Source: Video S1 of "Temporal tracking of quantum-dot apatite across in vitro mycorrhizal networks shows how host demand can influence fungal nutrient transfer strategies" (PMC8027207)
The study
The authors tag apatite, a mineral form of phosphorus, with fluorescent nanoparticles (quantum dots, QDs) and follow it through an arbuscular mycorrhizal fungus, Rhizophagus irregularis, growing in vitro with transformed carrot roots. They ask how the fungus distributes phosphorus among roots and its own hyphae.

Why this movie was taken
To look at the inside of living hyphae after QD-apatite is supplied; a companion movie films hyphae without it. Once the network outside the root had formed (about 45 days), 100 µl of QD-apatite solution was added, and filming took place seven days later. Bright-field and fluorescence (365 nm excitation) were lit together at ×100 and recorded as one greyscale image, so hyphal outlines, contents and QD signal appear together. The colours are a lookup table (plasma: dark purple low, orange to yellow high), not separate channels; the large bright areas are QD-apatite. The QD colour used is not stated. Single panel; clock in min:sec, 00:00 to 01:00. Scale bar 10 µm.

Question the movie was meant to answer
What do the contents of the hyphae look like, and how do they move, in a culture given QD-apatite?

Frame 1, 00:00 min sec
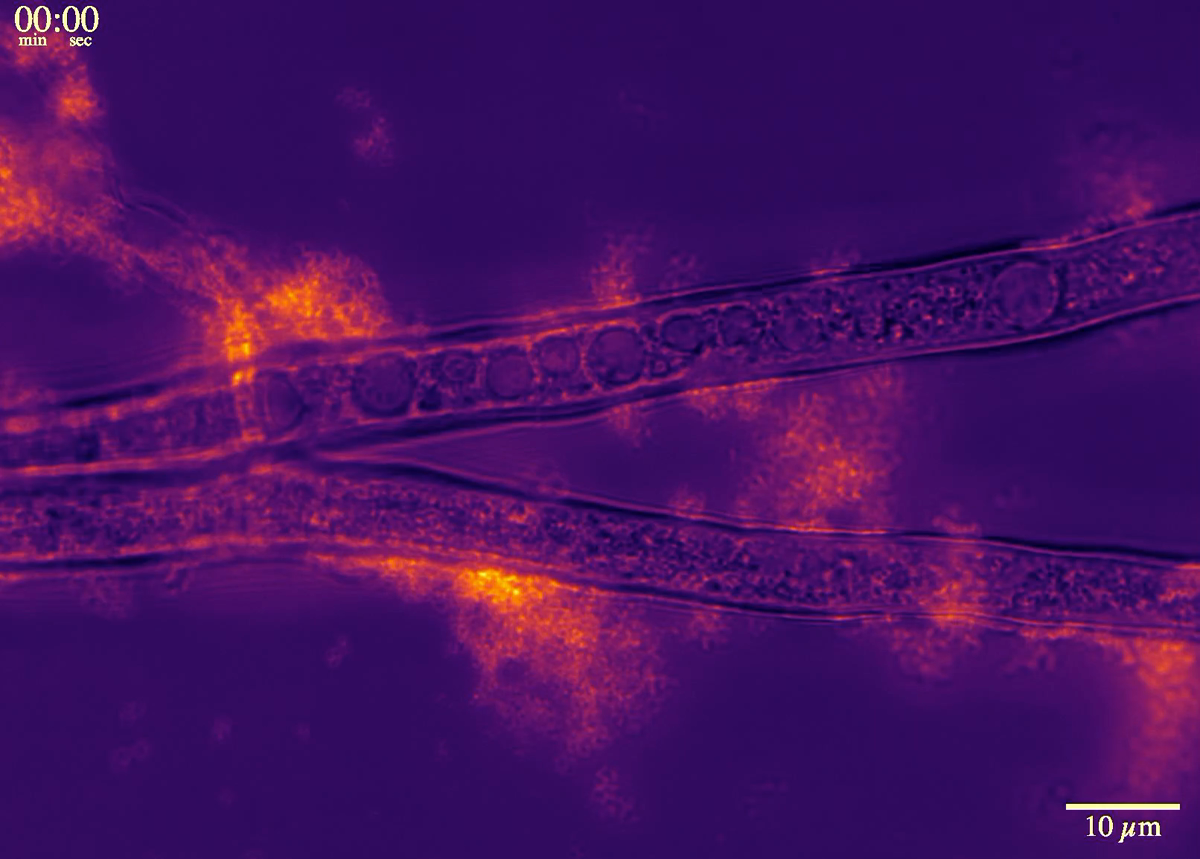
Two living hyphae of *Rhizophagus irregularis* lie side by side and diverge, either as a branch point or as neighbours that part. AM fungal hyphae are largely free of septa, so nuclei, mitochondria, lipid droplets and vacuoles share one continuous cytoplasm. In other studies, motor proteins and bulk flow move these contents both ways: carbon from the root travels outward as lipid, while phosphate taken up from outside is stored as polyphosphate in vacuoles and carried toward the root. The movie asks what this traffic looks like a week after QD-apatite was supplied.

The mineral now sits mostly outside the fungus, as bright, grainy aggregates against the walls, where phosphate uptake could occur. The two hyphae hold different contents. The lower is packed with fine granular cytoplasm. The upper carries a row of round bodies, up to about 5 µm across and nearly filling its width, with granular cytoplasm between them and farther along. Their smooth outlines and dim interiors suggest vacuoles, though large lipid droplets are possible; they show no strong QD signal. A bright band crosses the upper hypha near the fork, perhaps a septum or overlying QD-coated material. Intact walls and full cytoplasm suggest living hyphae, but one frame cannot show flow.

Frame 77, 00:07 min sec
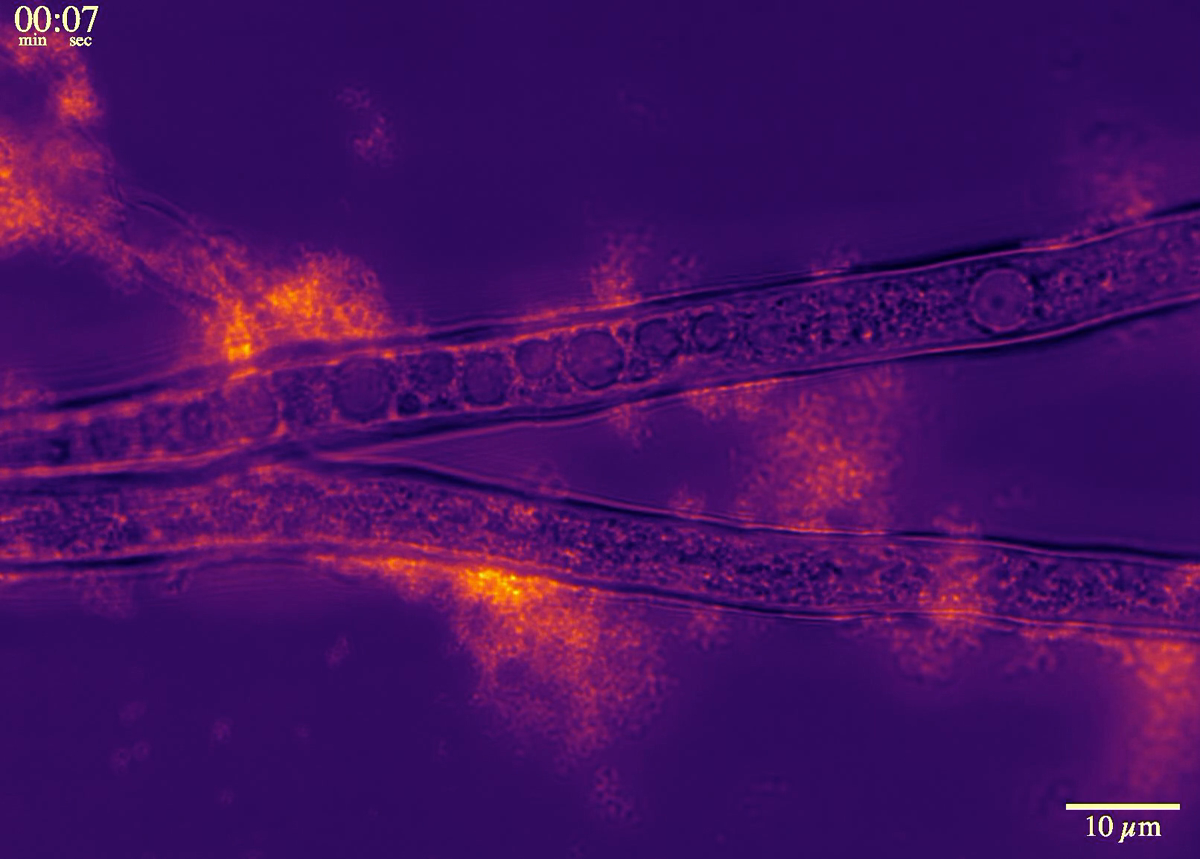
The upper hypha moves its contents in two ways at once, which confirms that it is alive. The row of round bodies first shifts about 1 µm away from the fork, reverses at about 2 to 3 s, then travels nearly 3 µm toward and into the fork, at roughly 0.6 µm/s. The bodies keep their order and nearly their spacing, and the large isolated one moves with them, while walls and mineral aggregates stay still. This shared, reversing motion fits bulk flow driven by small pressure differences better than motors hauling each body separately. Meanwhile fine particles slip past the bodies away from the fork, at about 1 to 4 µm/s, even against the flow. They are probably carried by motors on cytoskeletal tracks.

The bright band is probably not a septum, as I suggested earlier: a body slides into its position and the band disappears. It may be light from the fixed QD-coated material, altered by the passing contents.

In the lower hypha the fine granules stream away from the fork, at about 0.5 to 1 µm/s, with a minority running the other way. In another study of R. irregularis, contents also moved in both directions within single hyphae and reversed within seconds (PMC6584331). The round bodies still show no strong QD signal.

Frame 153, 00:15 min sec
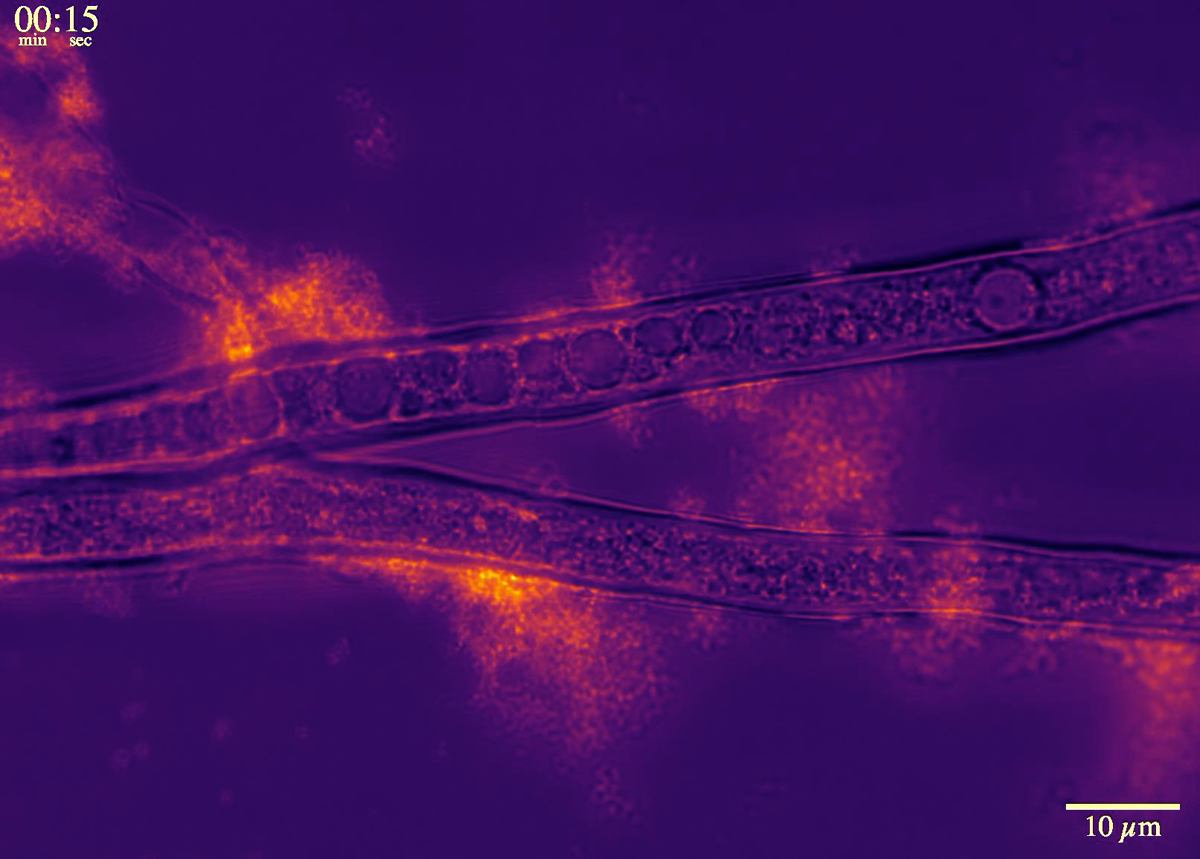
The upper hypha's flow toward the fork has almost stopped, and its round bodies drift only slightly. They slip about 0.4 µm farther toward the fork by 9 to 10 s, then creep back in small steps, ending 0.2 to 0.3 µm farther from the fork than at 7 s. The row and the large isolated body make this drift together, so the bodies still share one moving cytoplasm. Probably the pressure difference that pushed it earlier has nearly evened out, and packed bodies nearly filling the tube add drag.

Fine particles do not stop with them. They keep passing the bodies away from the fork at about 1 to 4 µm/s, and one track runs straight through the bright-band position at about 2 µm/s. Transport that goes on while the bulk stands still is probably motor-driven, and the hypha is open there at least to small cargo.

The round bodies keep their sizes and order and do not visibly fuse. The one at the fork looks brighter than its neighbours, but it lies beside the fixed QD-apatite aggregate, so stray light is likelier than QD uptake.

The lower hypha's fine granules keep streaming away from the fork at about 0.5 to 1 µm/s, with some opposing traffic, so this neighbour does not share the stall.

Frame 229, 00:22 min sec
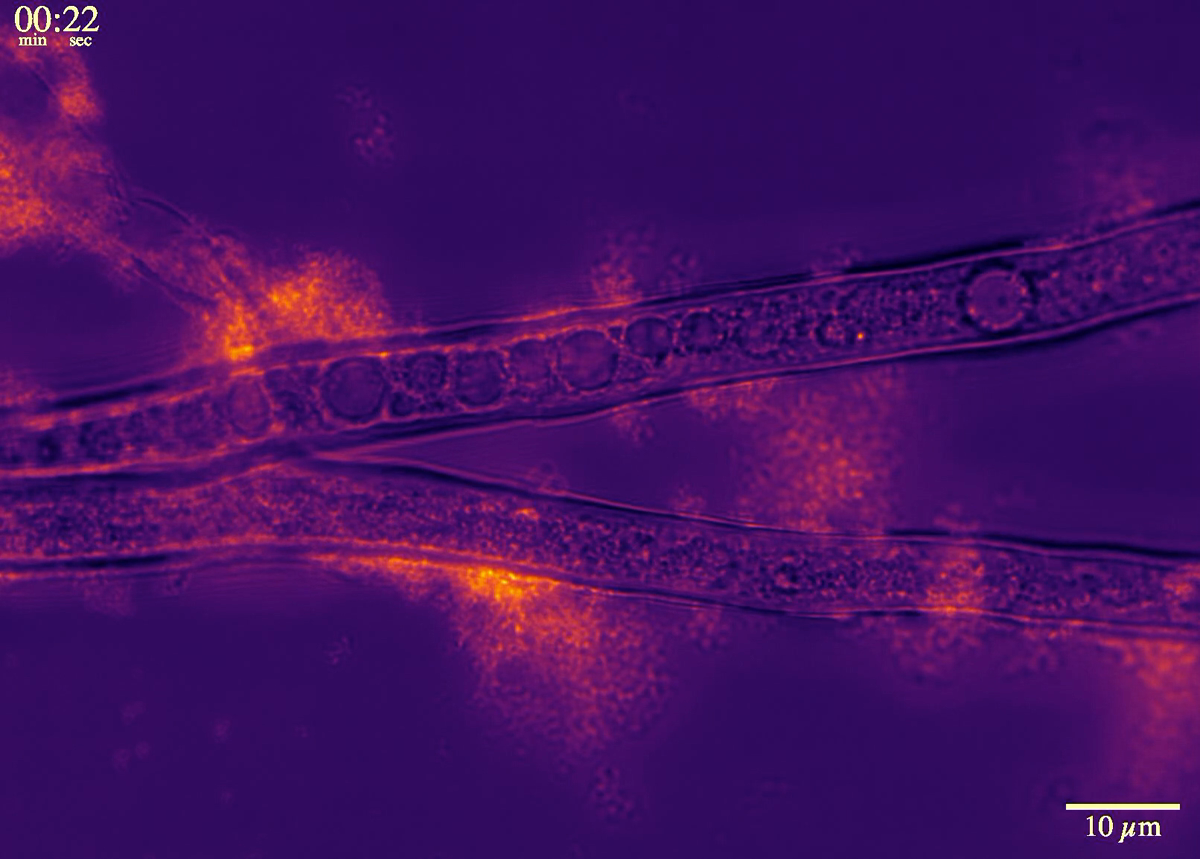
The upper hypha's cytoplasm is still oscillating, now with a slight bias toward the fork. Its round bodies slip about 0.7 µm that way by 17 s, mostly recover by 19 s, then slip again to about 0.9 µm by 21 s and pause. The large isolated body makes nearly the same excursions tens of micrometres away. Two cycles with a period of a few seconds weaken my earlier idea that the pressure was simply evening out: something probably keeps renewing a small imbalance, such as changing flow elsewhere in the network. Fluctuating motor forces on a coupled cytoplasm could also do this.

Fine particles keep running away from the fork between the rocking bodies; one track from about 20 s advances steadily at nearly 3 µm/s. Their steady course beside an oscillating column again suggests a separate, probably motor-driven pathway.

A tiny bright granule between the row and the isolated body, present since the start, becomes sharper and brighter from about 20 s. It could be a refractile lipid droplet turning into focus or QD-bearing material; the combined light cannot separate these. The round bodies remain dim and unfused. The lower hypha's granules still stream away from the fork, at about 0.4 to 0.8 µm/s, with a minority returning.

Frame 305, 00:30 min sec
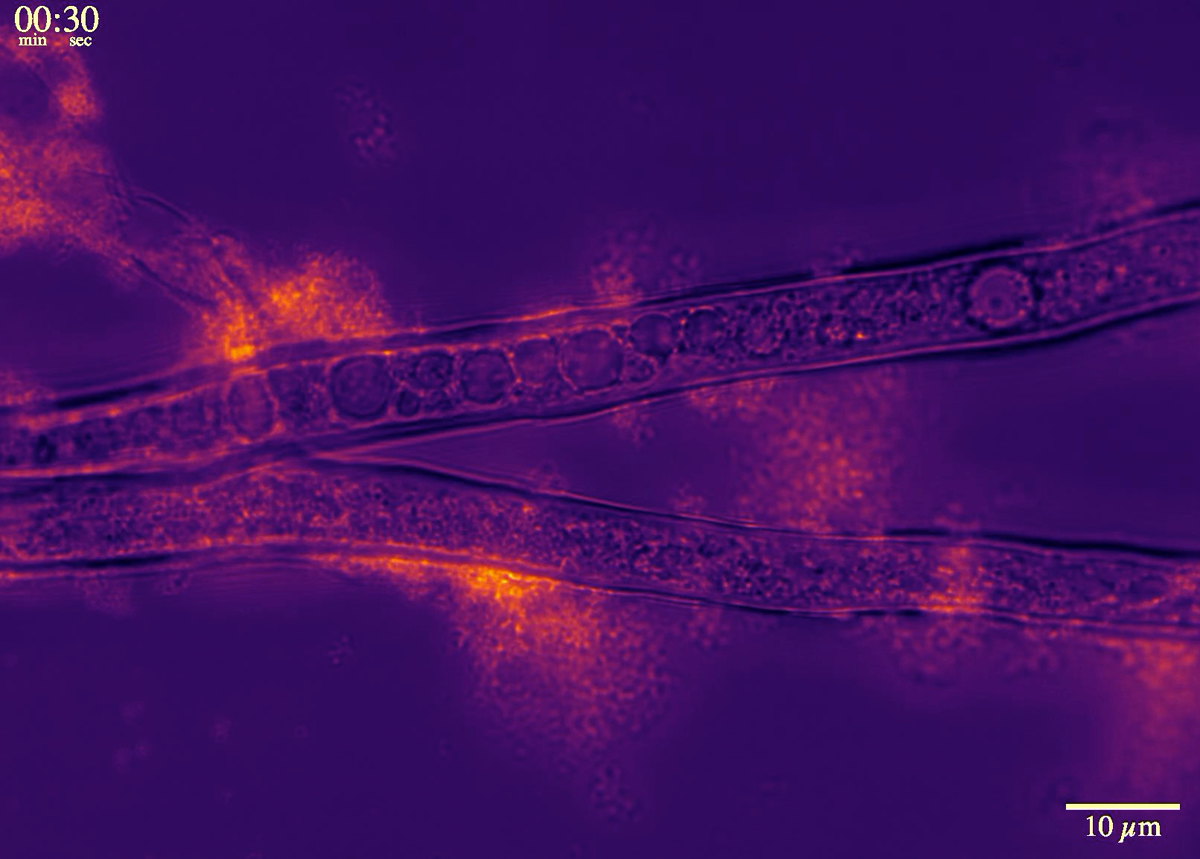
The upper hypha's large bodies stay near balance, but they now begin to repack. They first creep about 0.4 µm toward the fork. From about 26 to 30 s they drift back, ending roughly 0.5 µm farther from the fork than at 22 s. The large isolated body drifts the same way but slightly less, so the contents are coupled without being rigidly linked.

Within the row, small round bodies become clearer in the gaps between larger ones, and the membranes there meet in sharp, three-way junctions like those in a foam. This is probably soft, vacuole-like compartments pressing together as the column rocks; a slight rotation or change of focus could also reveal them. I see no fusion or division. The shapes favour vacuoles over lipid droplets, and in another report large vacuoles were seen inside hyphae given QD-apatite and not in hyphae without it (PMC7898638).

The bodies do not block all traffic: fine particles still thread past them away from the fork at about 1 to 4 µm/s. The tiny bright granule persists, and the row's interiors stay much dimmer than the mineral. The lower hypha's granules stream away from the fork at about 0.5 to 0.9 µm/s, with some traffic in the opposite direction.

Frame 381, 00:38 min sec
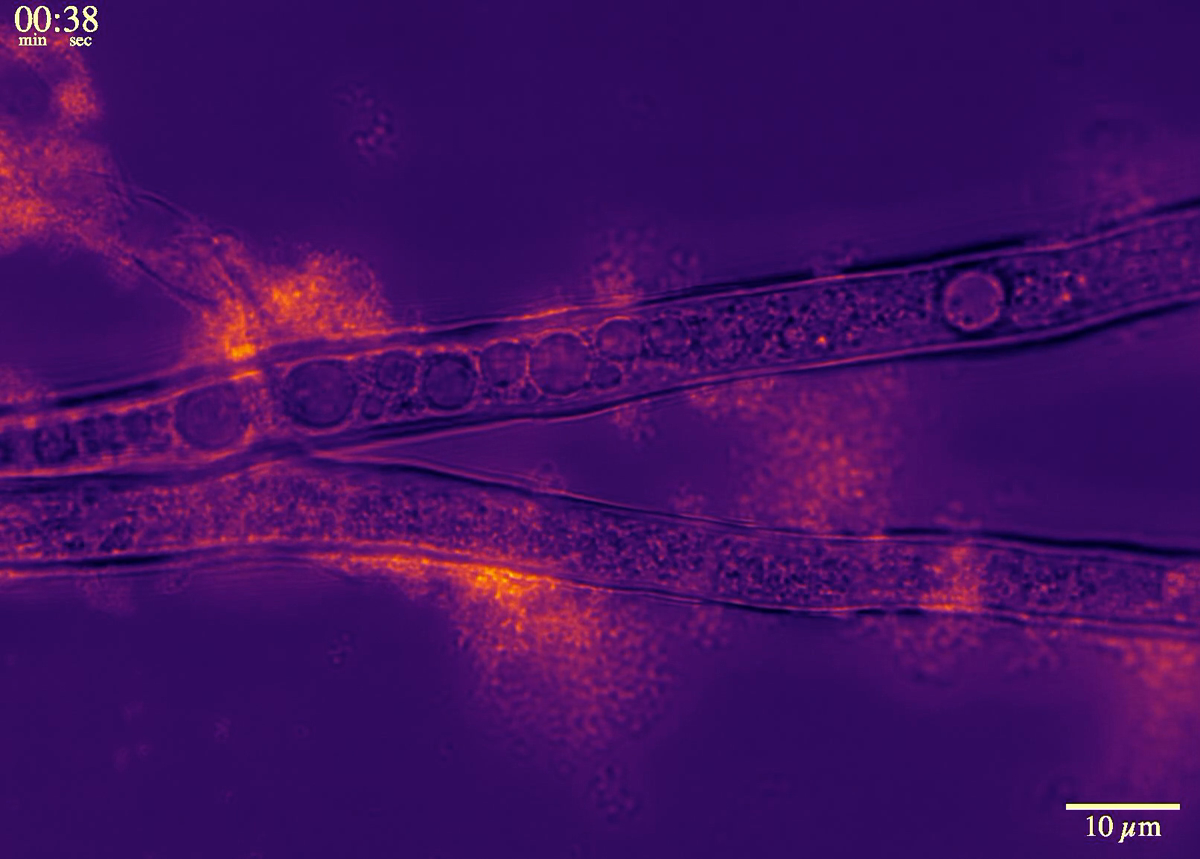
The upper hypha has gone back from rocking to net transport, and its cytoplasm flows into the fork again. The row of round bodies advances about 3 µm in about 8 s, nearly pausing around 34 to 35 s, and does not reverse as it did before. The renewed pressure imbalance I proposed now probably favours one direction for longer, though coordinated motor pulling is still possible. The large isolated body covers only about 2.3 µm, while the bright granule between it and the row covers about 3.4 µm and granules on its far side about 3 µm. Cytoplasm on both sides therefore outruns it, as expected if a body nearly filling the tube is held back by the slow fluid near the wall. Even now a few fine particles travel the opposite way, away from the fork, at about 2 to 4 µm/s, so this hypha carries traffic in both directions.

The body at the fork is a narrow oval at first, becomes pointed on its trailing side, then rounds up to about 6 µm across once past. This suggests a soft, fluid-filled vacuole squeezing through, although overlying material could distort its outline. The bright band reappears behind it; because the body crossed that position intact, a closed septum there is very unlikely.

The lower hypha's granules still move mainly away from the fork, at about 0.5 to 0.8 µm/s, opposite to the upper hypha's column, so the two hyphae are probably driven independently here.

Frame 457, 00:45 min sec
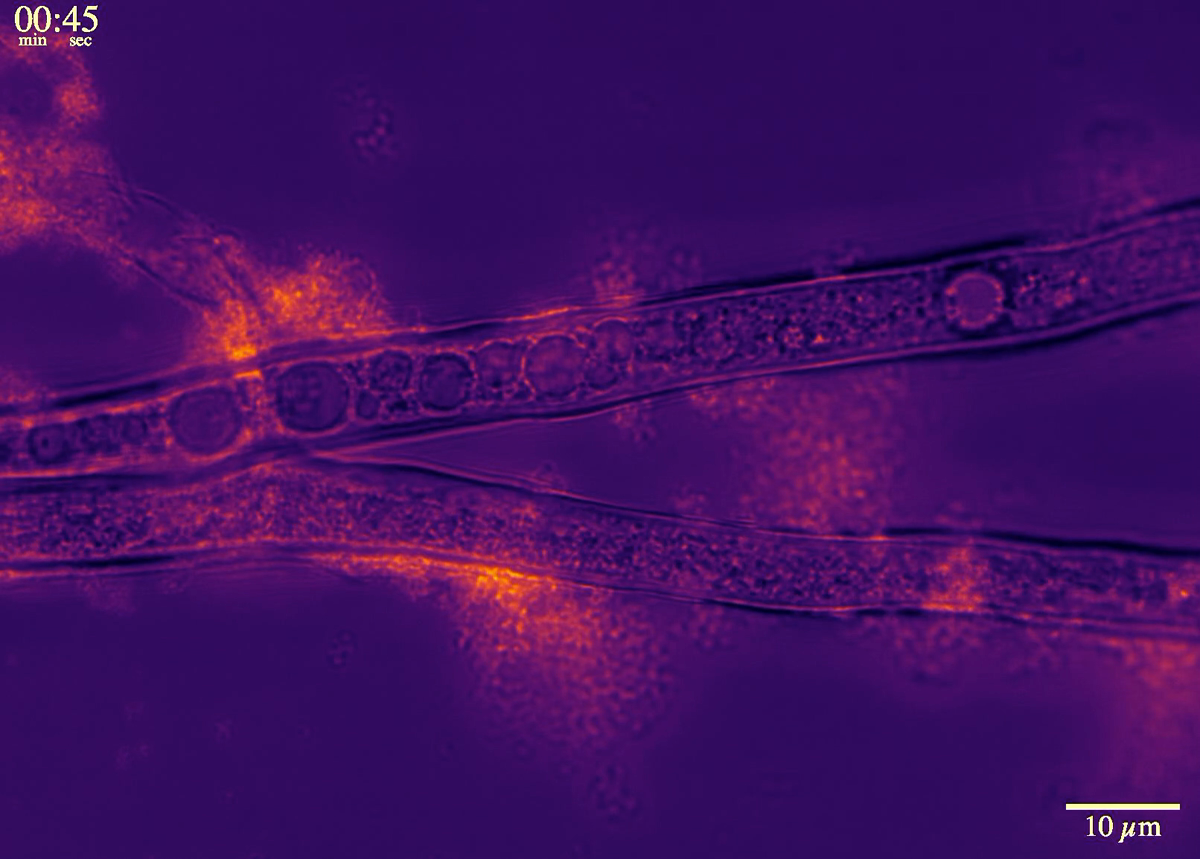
The upper hypha's renewed flow stalls and partly recoils. The two large round bodies flanking the bright band move another 1.4 µm or so in the earlier direction, slow to a halt by about 41 to 43 s, then slide back roughly 0.9 µm. The large isolated body shifts about 1 µm and returns almost completely, while the row keeps a gain of about 0.4 to 0.5 µm. The shared halt and recoil fit a driving pressure imbalance that fades or reverses within seconds. Resistance may contribute: the next large body stops with its leading edge close to the band and looks slightly flattened there, so it may need more pressure to squeeze through.

Fine particles are not held up by this stall. They stream past the packed bodies away from the fork at up to about 4 µm/s, some through the bright-band position. Large vacuoles and small cargo therefore probably move by different means, pressure for the first and motors for the second.

Smaller bodies farther back in the row change their overlap without clear fusion, consistent with soft vacuoles repacking, although focus shifts could contribute. The large bodies' interiors stay dim, giving no evidence of strong QD loading. The lower hypha's granules keep streaming away from the fork at about 0.6 to 0.9 µm/s, with a minority returning.

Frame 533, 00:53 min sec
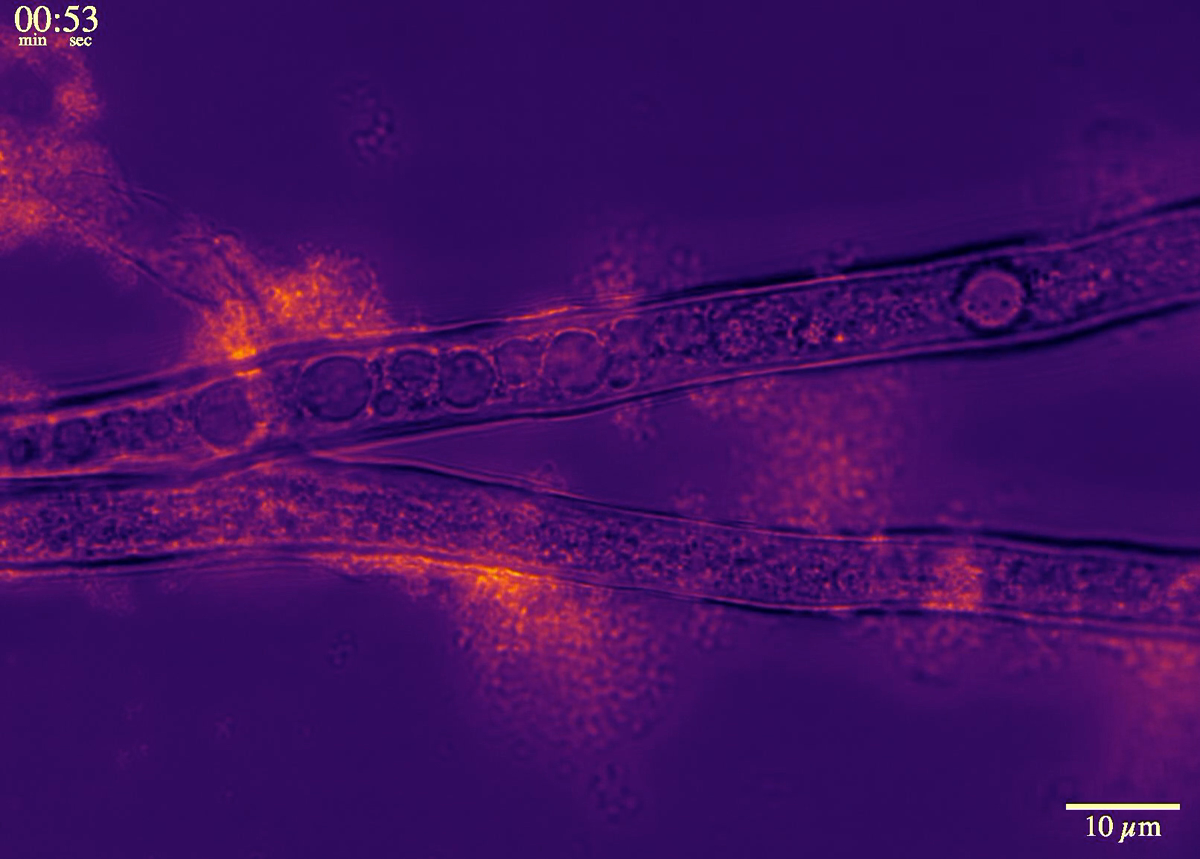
The upper hypha's recoil becomes a sustained return, and its cytoplasm flows back out of the fork. The row moves about 1.1 µm by 49 s (near 0.3 µm/s), then slows steadily to a total of about 1.8 µm. That cancels about half of the advance made since 30 s. The isolated body follows, covering roughly 1.6 µm. Such shared backflow, slowing in seconds, fits a pressure imbalance that reversed and then faded. Fine particles travel the same way but faster, at about 1 to 4 µm/s, as they did when the column moved against them, so their direction does not follow the pressure.

The large body that had passed the fork narrows from about 6 to 5 µm along the hypha as it backs into the bright-band region, without visible rupture. It is therefore probably a soft vacuole, though overlying glare may hide part of its edge.

The isolated body now has a bright rim in a dark surround and holds several small dark specks that shift within its outline. A change of focus probably explains the rim. The specks, if inside, favour a fluid-filled vacuole over a uniform lipid droplet, though they could be vesicles lying on its surface. The lower hypha's granules stream away from the fork at about 0.7 to 1 µm/s, with a minority returning.

